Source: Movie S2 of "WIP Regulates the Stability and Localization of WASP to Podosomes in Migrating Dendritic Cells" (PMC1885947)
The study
The authors compare dendritic cells (immune cells that migrate) from wild-type and WIP−/− animals. WIP is a protein that binds WASP, a regulator of actin polymerization. They ask what WIP does in cell adhesion, the actin cytoskeleton and movement.

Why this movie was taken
It shows live WIP−/− dendritic cells on poly-L-lysine-coated glass in a viewing chamber; a companion movie shows wild-type cells. Imaging is interference reflection microscopy, in greyscale with no fluorescent marker. In general, darker areas of the cell are closer to the glass and brighter areas are farther from it, though brightness is not an exact distance. Single panel, with one cell near the centre in the first and last frames. Horizontal bands in the background are likely imaging artefacts. Images were taken 10 s apart and shown at 10 frames per second; the file has 45 frames, so about 7 min if none were dropped. No clock or scale bar is visible.

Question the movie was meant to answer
How do the edges of a dendritic cell without WIP, and its contacts with the glass, behave over time?

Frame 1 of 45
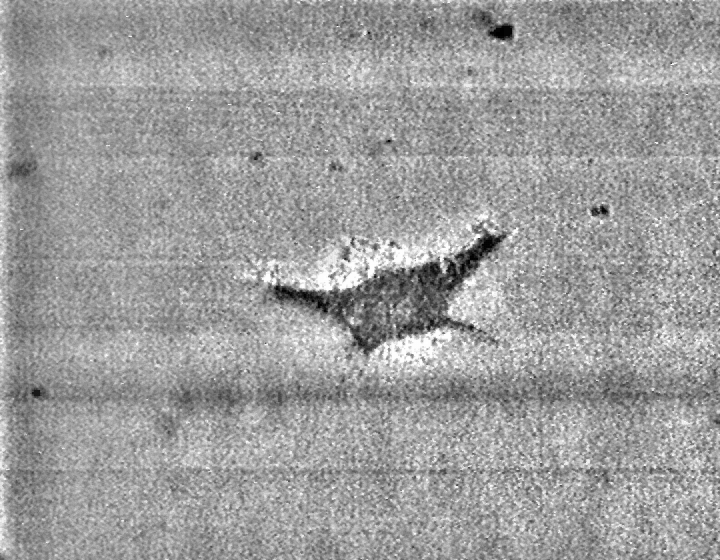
This dendritic cell is holding on to the glass through its underside, which is pinned most tightly along a few narrow arms. Dendritic cells normally crawl by polymerizing branched actin at the front, anchoring the new edge, and releasing older contacts behind. WASP drives part of that polymerization through the Arp2/3 complex. WIP binds WASP and, in other work on blood cells, protects it from degradation and helps place it at podosomes, the short-lived actin-cored adhesions behind the leading edge. The movie asks how edges and contacts behave without WIP. Poly-L-lysine binds the negatively charged cell surface, so some attachment here may need no integrin signalling.

The close-contact area, dark in interference reflection, forms a body with two tapering arms on roughly opposite sides, a pointed corner and a thin process. The arms are darkest, so their membrane probably lies closest to the glass, while the mottled body is less uniformly apposed. Between these points the margin curves inward, as expected if cortical tension pulls on fixed anchors. Bright, speckled zones beside the body and near one arm tip are probably membrane raised off the glass, perhaps unattached lamella or ruffles. No broad, closely attached lamella marks a clear front, but one frame cannot show whether any edge is advancing or retracting.

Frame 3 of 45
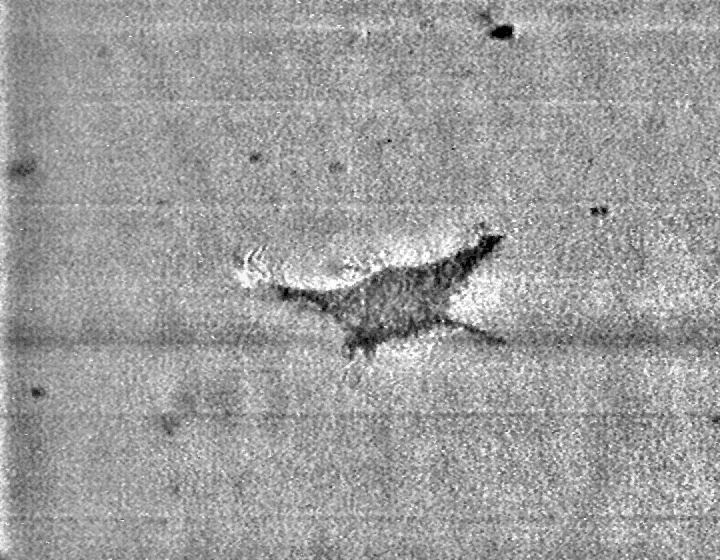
The cell keeps its main anchors over these 20 s while its free edges keep remodelling, so actin at the margin is probably still active without WIP. Beyond the tip of one long arm, the speckled membrane has become a fan of curved fringes. Such alternating bands suggest a sheet sloping up from the glass, probably a ruffle or lamella that extends without sticking. The dark contact just behind it has thinned and perhaps drawn back slightly, so this protrusion is not yet being converted into new adhesion.

At the pointed corner, the close contact has broadened and frayed into short fingers, either small new protrusions or strands left as the edge pulls in. The raised speckled membrane beside the body has shrunk to a narrower rim, probably by folding back or changing height. The opposite arm tip stays put. The thin process looks darker, but a background band now crosses it, so tighter attachment there is uncertain. The body has not moved appreciably.

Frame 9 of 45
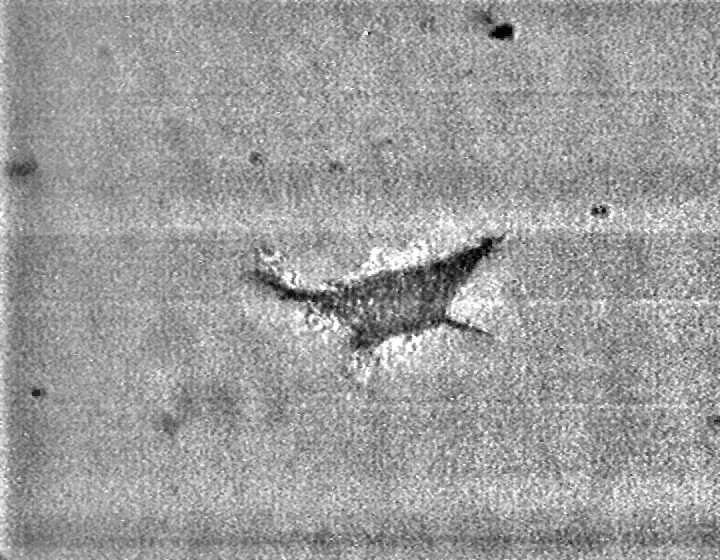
The cell has now turned part of its unattached protrusion into close contact, so the earlier impression that this ruffle was not gaining adhesion held only briefly. Within about 30 s, the arm behind the fringed fan pushed its dark contact out to where the fan had been, then stopped advancing and stayed dark as a thin strand. The sheet probably settled onto the glass along a narrow strip, with polylysine perhaps helping it stick; its remaining raised membrane flickers beside the arm. So actin-driven protrusion and attachment can both occur without WIP, although the new contact is a narrow strand rather than a broad lamella.

Late in this minute, speckled raised membrane appears between this arm and the pointed corner, probably a fresh ruffle or locally lifted margin. The corner's fingers have merged or withdrawn. The opposite arm and the thin process persist, the latter now clear of the background band, and the body stays put: local edge activity is not yet producing net movement.

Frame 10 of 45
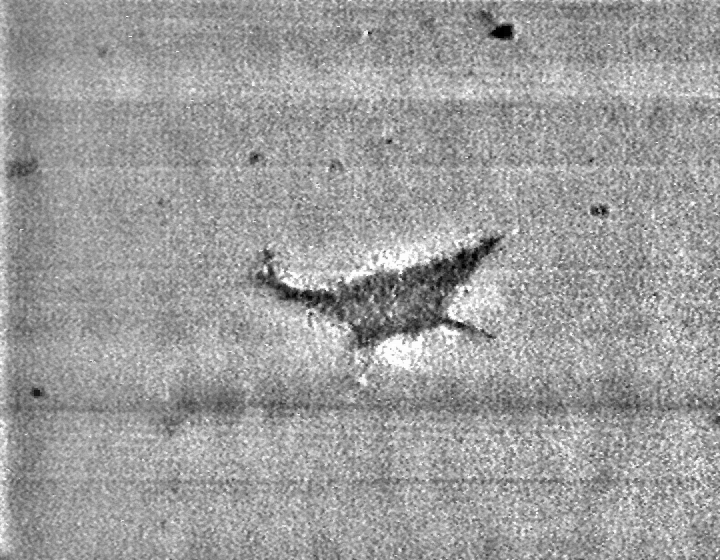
The cell raises a large unattached sheet between the pointed corner and the thin process while reshaping the contact it had just made. Within 10 s the scattered raised membrane there gathers into one broad, rounded, bright lobe, probably an actin-driven ruffle lifting well clear of the glass; the close contact behind it does not advance.

At the newly extended arm, the tip pulls back slightly from its farthest point, and the flickering membrane beside it now shows as a short dark hook branching sideways. Part of that ruffle has probably come down close to the glass while the older tip peeled off, though a fold at a dark-fringe height could look the same. Either way, the outermost attachment lasted only briefly, suggesting weak anchoring at this edge.

The speckled membrane between this arm and the pointed corner has dispersed to faint speckle, so it has not become a new front. The opposite arm and thin process keep their contacts, and the body stays put, so edge remodelling still produces no net movement.

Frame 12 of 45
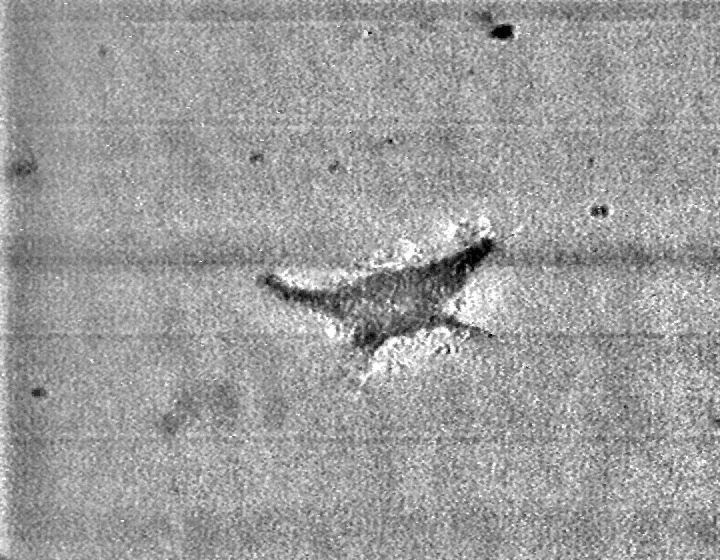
The cell is now giving up contact at both ends while its unattached margin keeps ruffling. The sideways hook on the recently extended arm is gone within 10 s and the arm ends in a single blunt strand, drawn back a little further, so the hook was either a brief touchdown or a fold passing through a dark-fringe height, not a lasting adhesion.

The opposite arm, steady until now, begins to yield: over the second 10 s its pointed tip shortens and blunts, with a faint thin line left beyond it. That line is probably a retraction fibre, membrane still stuck to the glass as the cortex pulls the tip back. A background band reaches this arm, so its darker look need not mean tighter attachment.

The rounded sheet between the pointed corner and the thin process first bulges farther out, then in the next 10 s collapses into lobes and curved fringes, so it lasted about 20 s without settling. Lobed ruffles also rise beside the opposite arm. Neither patch becomes broad close contact, and the body stays put.

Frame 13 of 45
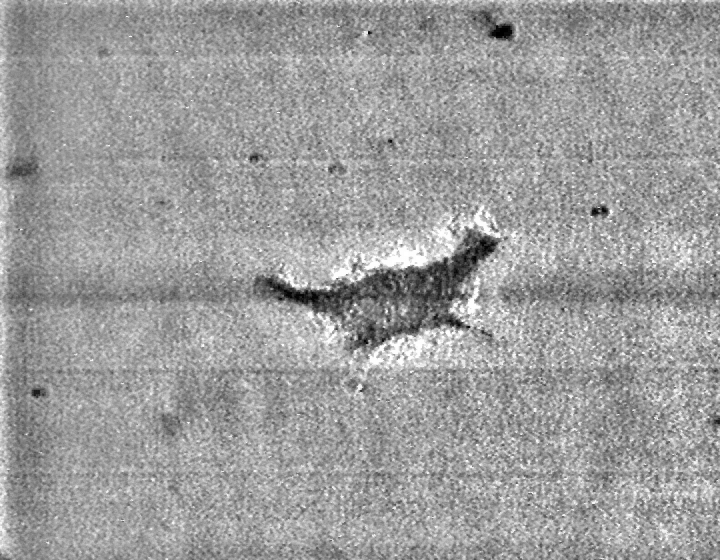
The cell spreads its hold at the opposite arm sideways without recovering the length it has just lost: within 10 s the blunted tip has become a broad, square-ended contact, nearly twice as wide as before, spreading toward the side where lobed ruffles stood. Part of that raised sheet has probably settled onto the glass, and a bright ruffle still borders the new end. The background band has moved off this arm, so the broadening is not caused by it. Only a short spike remains at one corner of the tip, so the faint line beyond it has mostly detached or is no longer resolved.

Between this arm and the thin process, the cell has drawn in or refolded its raised membrane, leaving a narrow rim instead of a wide patch. The process keeps its reach, though its outer half is thin and broken, probably weakly attached. Without WIP, this cell can still make a wider contact quickly; whether it lasts is not yet known. The body stays put.

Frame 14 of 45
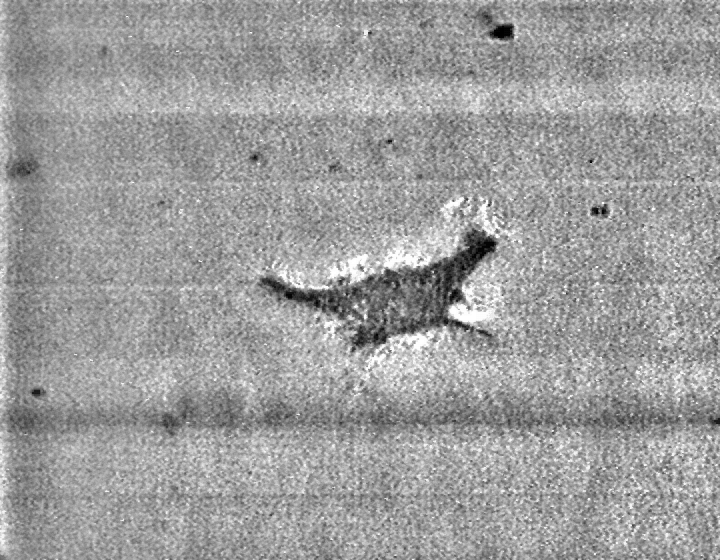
The cell pushes out a new unattached sheet in the bay between the opposite arm and the thin process, where the raised membrane had just narrowed to a rim. Within 10 s that rim becomes a rounded, faintly fringed sheet with a very bright lobe beside the process. It is probably a fresh actin-driven ruffle standing off the glass. At its base, a small dark spur extends from the body margin, perhaps the first part to touch down, though a fold at a dark-fringe height could look similar.

The opposite arm keeps its broadened, square-ended contact, so that gain has lasted at least 10 s, and a larger speckled ruffle now spreads beyond it. The thin process reads as continuous nearly to its tip, so its broken look was probably a brief lift or poor contrast rather than detachment. The recently extended arm has a narrower tip, but a background band has just left it, so lost contact there is uncertain. The body stays put.

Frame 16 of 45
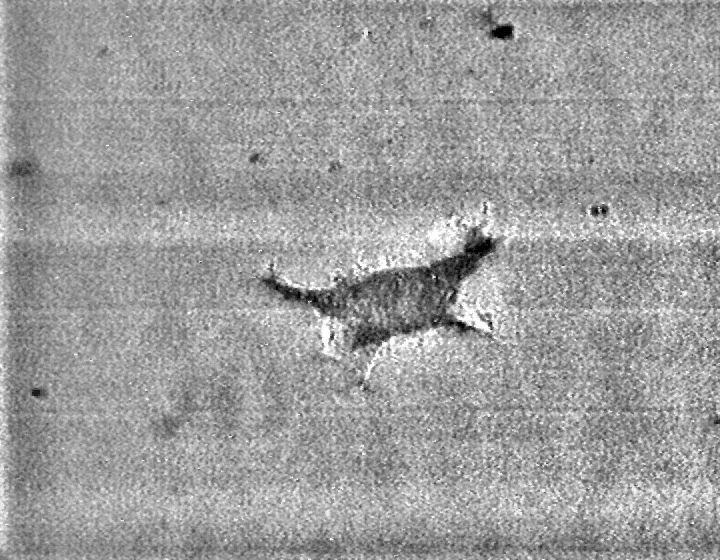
The cell is anchoring fine membrane extensions beyond its main contact while its broader holds come and go. The opposite arm loses its square end within 10 s and, as it tapers to a point, regains the length it had given up; 10 s later it partly rebroadens into a forked tip. The broad contact was seen for less than 30 s, and the arm seems to exchange width for reach, suggesting that this margin repeatedly settles and peels without maturing into stable adhesion.

From the pointed corner, the faint speckled trail seen earlier sharpens into a thin, curved bright strand ending in a small dark spot. This is probably a raised membrane edge or tether held at a distant point contact; whether it grew out or was left by a withdrawing sheet is unclear.

In the bay, the very bright lobe disperses into speckled membrane, then into streaks beside the thin process. The dark spur does not persist, so it was not a lasting foothold. New bright folds stand between the recently extended arm and the corner. The body still stays put.

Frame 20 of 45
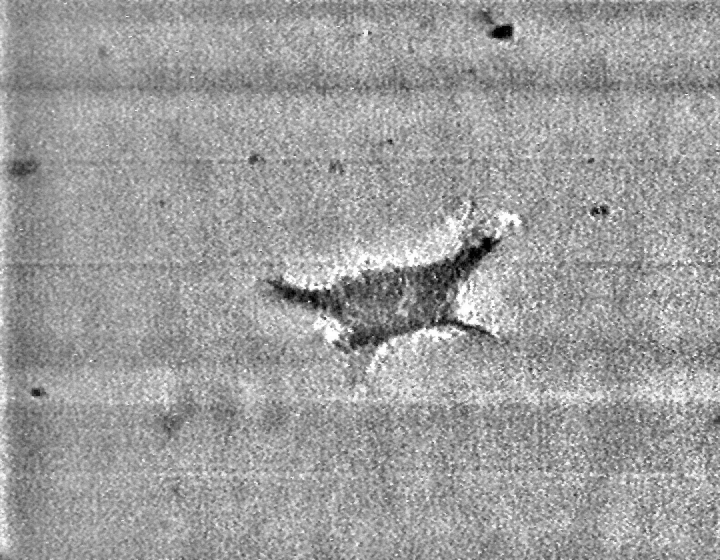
The cell keeps ruffling around contacts that stay in nearly the same places, so 40 s of edge activity again yields no net movement. At the opposite arm, the forked tip becomes pointed, broad and blunt, then narrow again, in steps of about 10 s. Its raised membrane rearranges throughout, ending with a bright lobe just beyond the tip, probably a new ruffle extending past the anchored region without settling. This supports repeated brief touchdown and peeling there.

The thin process behaves differently: after looking short and patchy early on, it ends as a continuous, slender, curved contact at least as long as before. It may be re-adhering along an existing track rather than growing.

At the pointed corner, the bright strand widens, breaks up and briefly regains a dark end spot before fading, so that distant hold was probably intermittent. Folds between this corner and the recently extended arm spread, then gather near the body. The arm loses its small upright branch and its tip continues a slow retreat: since its peak about 100 s ago it has given up most of the length it had gained, in steps too small to stand out from one image to the next.

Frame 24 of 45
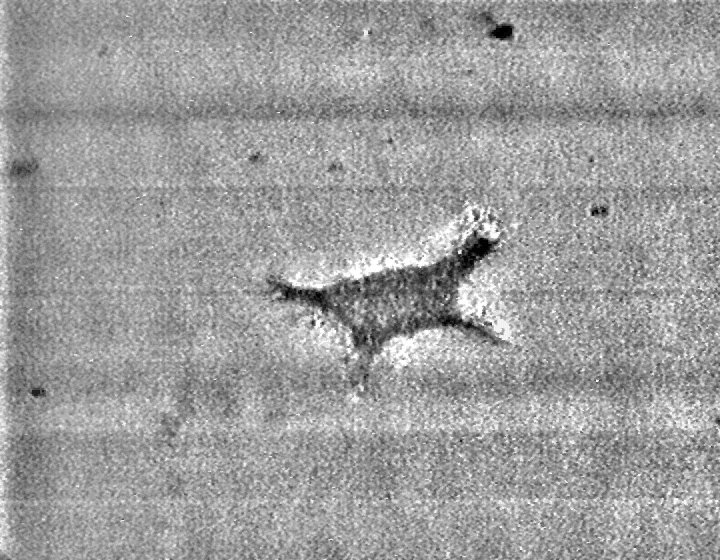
The cell converts part of a raised sheet at the pointed corner into a new narrow foothold, much as the first arm did earlier. A faint grey lobe there darkens over about 20 s, then narrows to a patchy strand with a bright, probably still-raised tip. Membrane is likely settling unevenly onto the glass; a background band near the outer end makes its final darkness less certain. The strand follows the earlier tether's path, so some hold there may have persisted when I called it intermittent.

In the bay, raised membrane surges along the thin process to a bright crescent at its tip within 10 s, folds, and then thins. The process lengthens slightly but gains no width, so this ruffle again yields little contact. A fresh ruffle appears between the process and the corner late on.

The opposite arm stays dark and blunt beneath churning ruffles, steadier than before. Protrusion continues in several directions without a dominant front, and the body stays put.

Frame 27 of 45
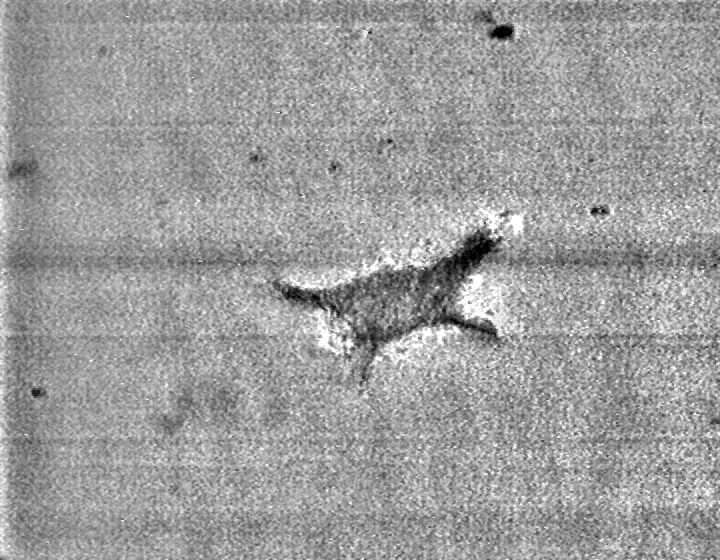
The cell narrows its new foothold and shortens two of its extensions, while its main attachments hold. At the pointed corner, the patchy strand frays into two, then becomes a single fine, curved dark line within 20 s. It stays dark now that the background band has moved off, so close contact there was real. Its bright tip is gone by the end, so the raised outer membrane has probably withdrawn or flattened, leaving a tether-like strand rather than a spreading edge.

The thin process looks faint and patchy, then darkens along its inner length; in the last 10 s its fine tip disappears and it ends shorter, thicker and blunt. Its distal hold probably let go while membrane nearer the body settled. The recently extended arm has by now crept back to about where it began, with only a faint smudge beyond its tip, so the foothold won from the first fan has been given up slowly over about 3 min rather than snapping off.

Ruffles beyond the opposite arm split into lobes, then regroup at its outer end without clearly extending the contact. Brighter folds build between the recently extended arm and the corner. The body stays put, so gains and losses of contact still remain local.

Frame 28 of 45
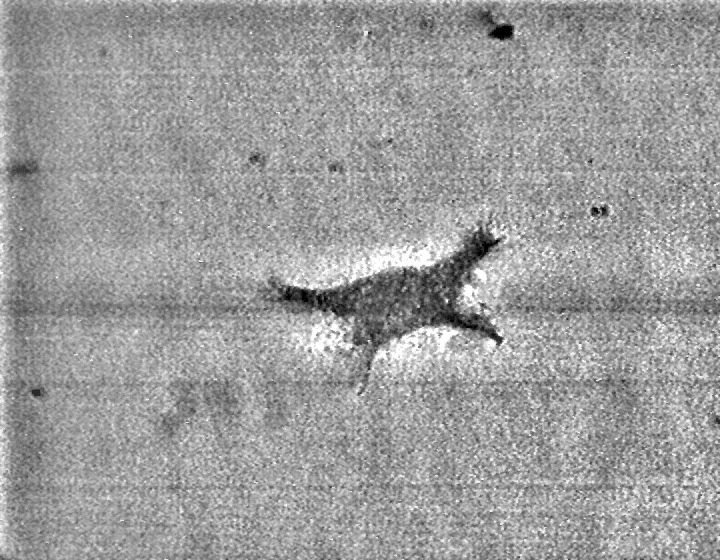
The cell pulls in or lowers its raised membrane at two edges while the contacts beneath splay and widen. Beyond the opposite arm, the bright ruffle that had regrouped at the tip is gone within 10 s, and the arm now ends in several short, dark spikes. Part of the sheet probably settled along narrow ribs as the rest folded back, although strands left by a withdrawing edge would look similar. The background band has left this arm, so its slightly paler shaft need not mean weaker attachment.

In the bay, the raised membrane shrinks to separate patches near the body while the thin process thickens and regains a little reach, ending in a dark, blunt tip. Some neighbouring membrane has probably come down beside it, so its recent shortening was not a lasting retreat. The fine strand at the pointed corner persists and reads slightly longer. Raised membrane brightens along the body's long sides, but the body stays put.

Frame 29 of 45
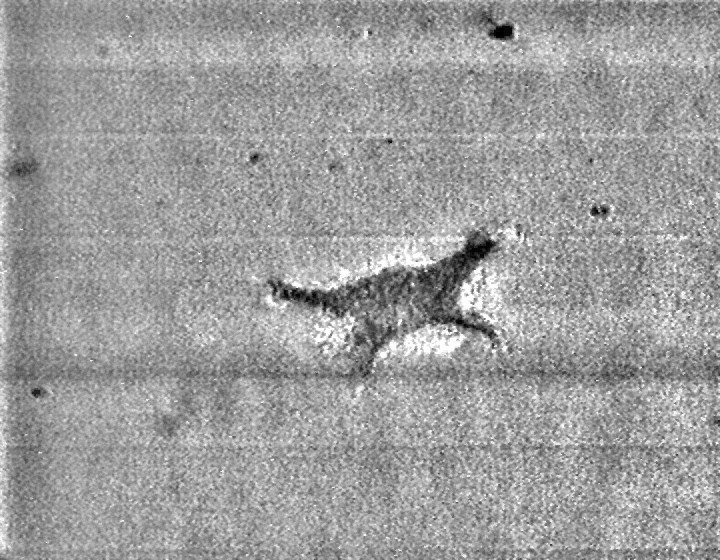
The cell lifts its outer margins again, undoing most of the contact it had just gained. At the opposite arm, the short spikes are gone within 10 s, leaving a blunt end with a paler rounded lobe, while new speckled membrane stands just beyond. The spikes were therefore brief holds, and a fresh ruffle is probably rising over the same place.

The thin process slims to a curved strand with a faint tip, so its thickening did not last either. Raised membrane fills the bay beside it and also brightens between the process and the pointed corner; membrane that had settled alongside has probably peeled up, although new ruffling could contribute.

At the corner, the strand's outer end turns bright, suggesting that it has lifted, but a background band crosses just inside it, so its remaining contact is hard to judge. The recently extended arm keeps its reach and gains a bright rim at its tip. The body stays put, held by the inner contacts.

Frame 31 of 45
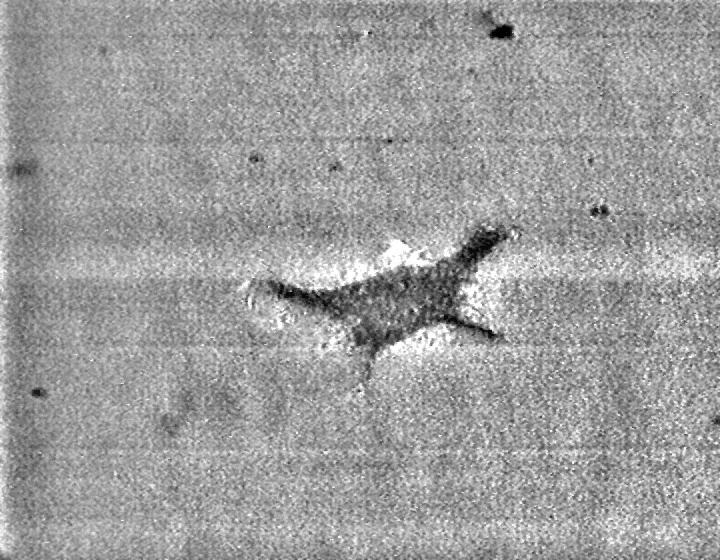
The cell sends a fresh, unattached sheet out from the recently extended arm, repeating what it did there at the start. A bright spot beside the tip opens within 10 s into a fan of curved fringes reaching past the dark contact, whose end thins. The membrane probably slopes up off the glass as actin pushes it out, and has not yet settled.

At the opposite arm, the blunt end splits into dark prongs with bright membrane between them, then fills in as a slightly longer contact, so part of the ruffle there has probably come down. The thin process loses its curved tip, thickens briefly and ends straight, slender and dark, as if its bent end let go and tension pulled it taut.

The strand at the pointed corner remains, though faint and patchy now that the band has moved off, so its hold is probably weak. A bright ruffle peaks along the body's long side between the two arms. The body stays put.

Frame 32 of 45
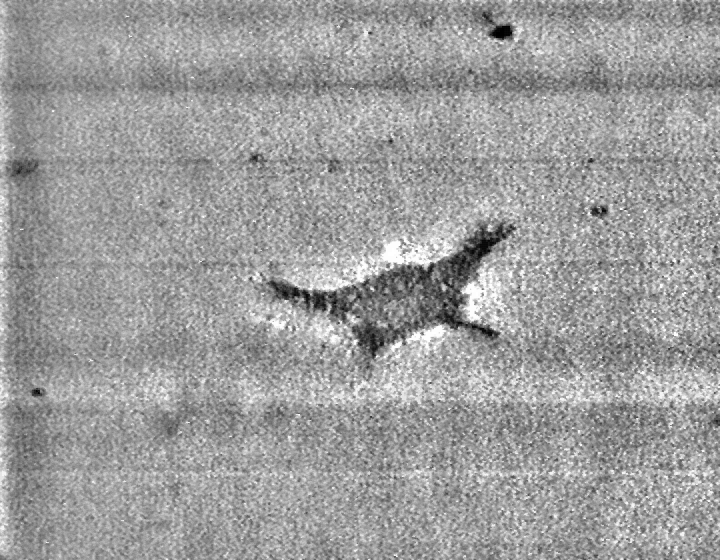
The cell takes back the sheet it had just sent out from the recently extended arm. Within 10 s the curved fringes are gone and only scattered raised membrane remains, while the arm's dark contact keeps about the same reach. This time the ruffle has probably folded back or flattened without giving the arm a longer foothold, unlike the first fan.

At the opposite arm, the blunt end frays again into short dark fingers, the longest reaching where bright membrane stood just beyond the tip. A narrow rib of that ruffle has probably settled as the spaces between fingers lifted, and earlier spikes here were brief.

The strand at the pointed corner now reads as a short, faint stub, consistent with its weak hold giving way, though a background band crosses its former outer end. The thin process stays straight and dark, and raised membrane in the bay draws closer to the body, which stays put.

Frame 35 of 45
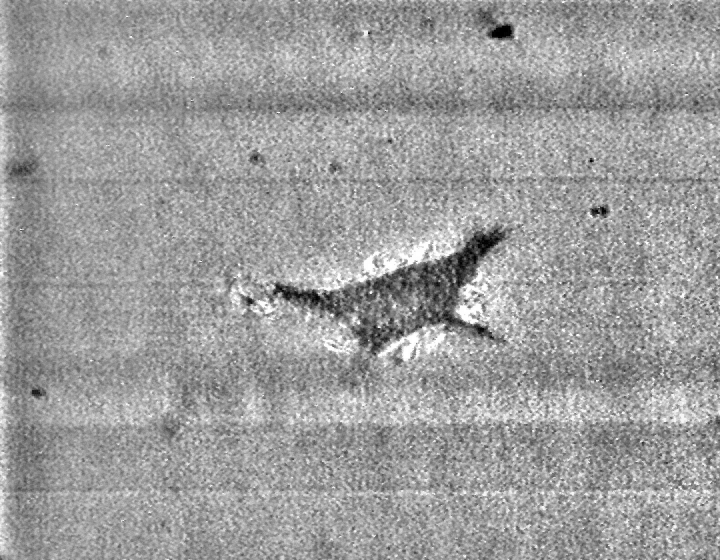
The cell launches another unattached sheet from the recently extended arm, the third fan seen at this site, so this margin keeps re-initiating protrusion without WIP. Over about 20 s, scattered raised membrane and a dark smudge beyond the tip become a fan of curved fringes with a small dark spot inside. The spot may be an isolated touchdown or a fold at a dark-fringe height; a bright gap still separates it from the arm's contact, which has not advanced.

At the pointed corner, the strand I thought was giving way reappears as a fine dark line for 10 to 20 s, then is lost in a diffuse grey patch. It probably peels off or is covered by membrane sloping above the glass, though a background band nearby limits that reading.

The opposite arm keeps most of its new length over these 30 s as its fingers draw together into a tapered tip, so this extension has lasted longer than the earlier spikes there. Streaked ruffles build between the corner and the thin process, which keeps its hold. The body stays put.

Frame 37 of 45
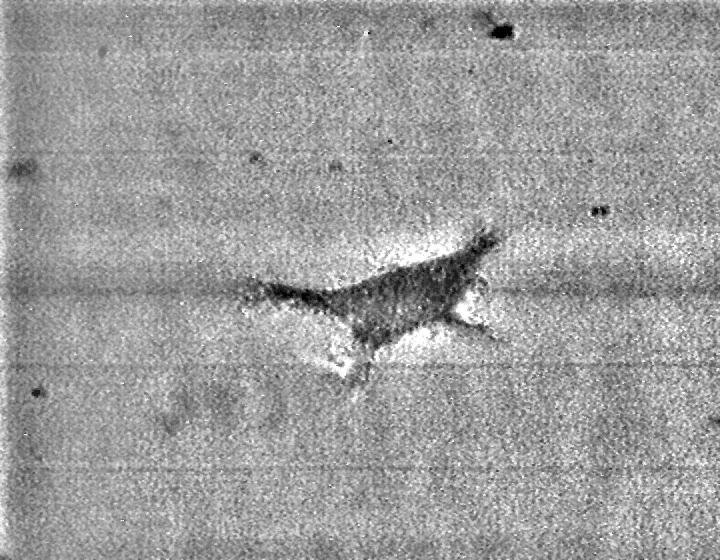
The cell takes back its third fan at the recently extended arm while raising a new sheet at the pointed corner. Within 10 s the fan's curved fringes shrink to scattered speckles. By 20 s the arm's dark contact seems to reach a little farther into that area, so part of the sheet may have settled as the rest folded back, but a background band now crosses the arm and could exaggerate this.

Beside the corner, the raised folds swell into a bright lobe, then extend outward. The diffuse grey patch there becomes a speckled projection with a fine dark line along it, probably a sloping ruffle with only a narrow strip near the glass on the strand's old path.

The opposite arm gives up much of its recent extension in the first 10 s, ending in a blunter tip, then frays without shortening further, so its fingers' hold lasted roughly half a minute. The thin process slims and its outer half becomes patchy, though it keeps about the same reach. The body stays put: activity shifts between edges without any one becoming a lasting front.

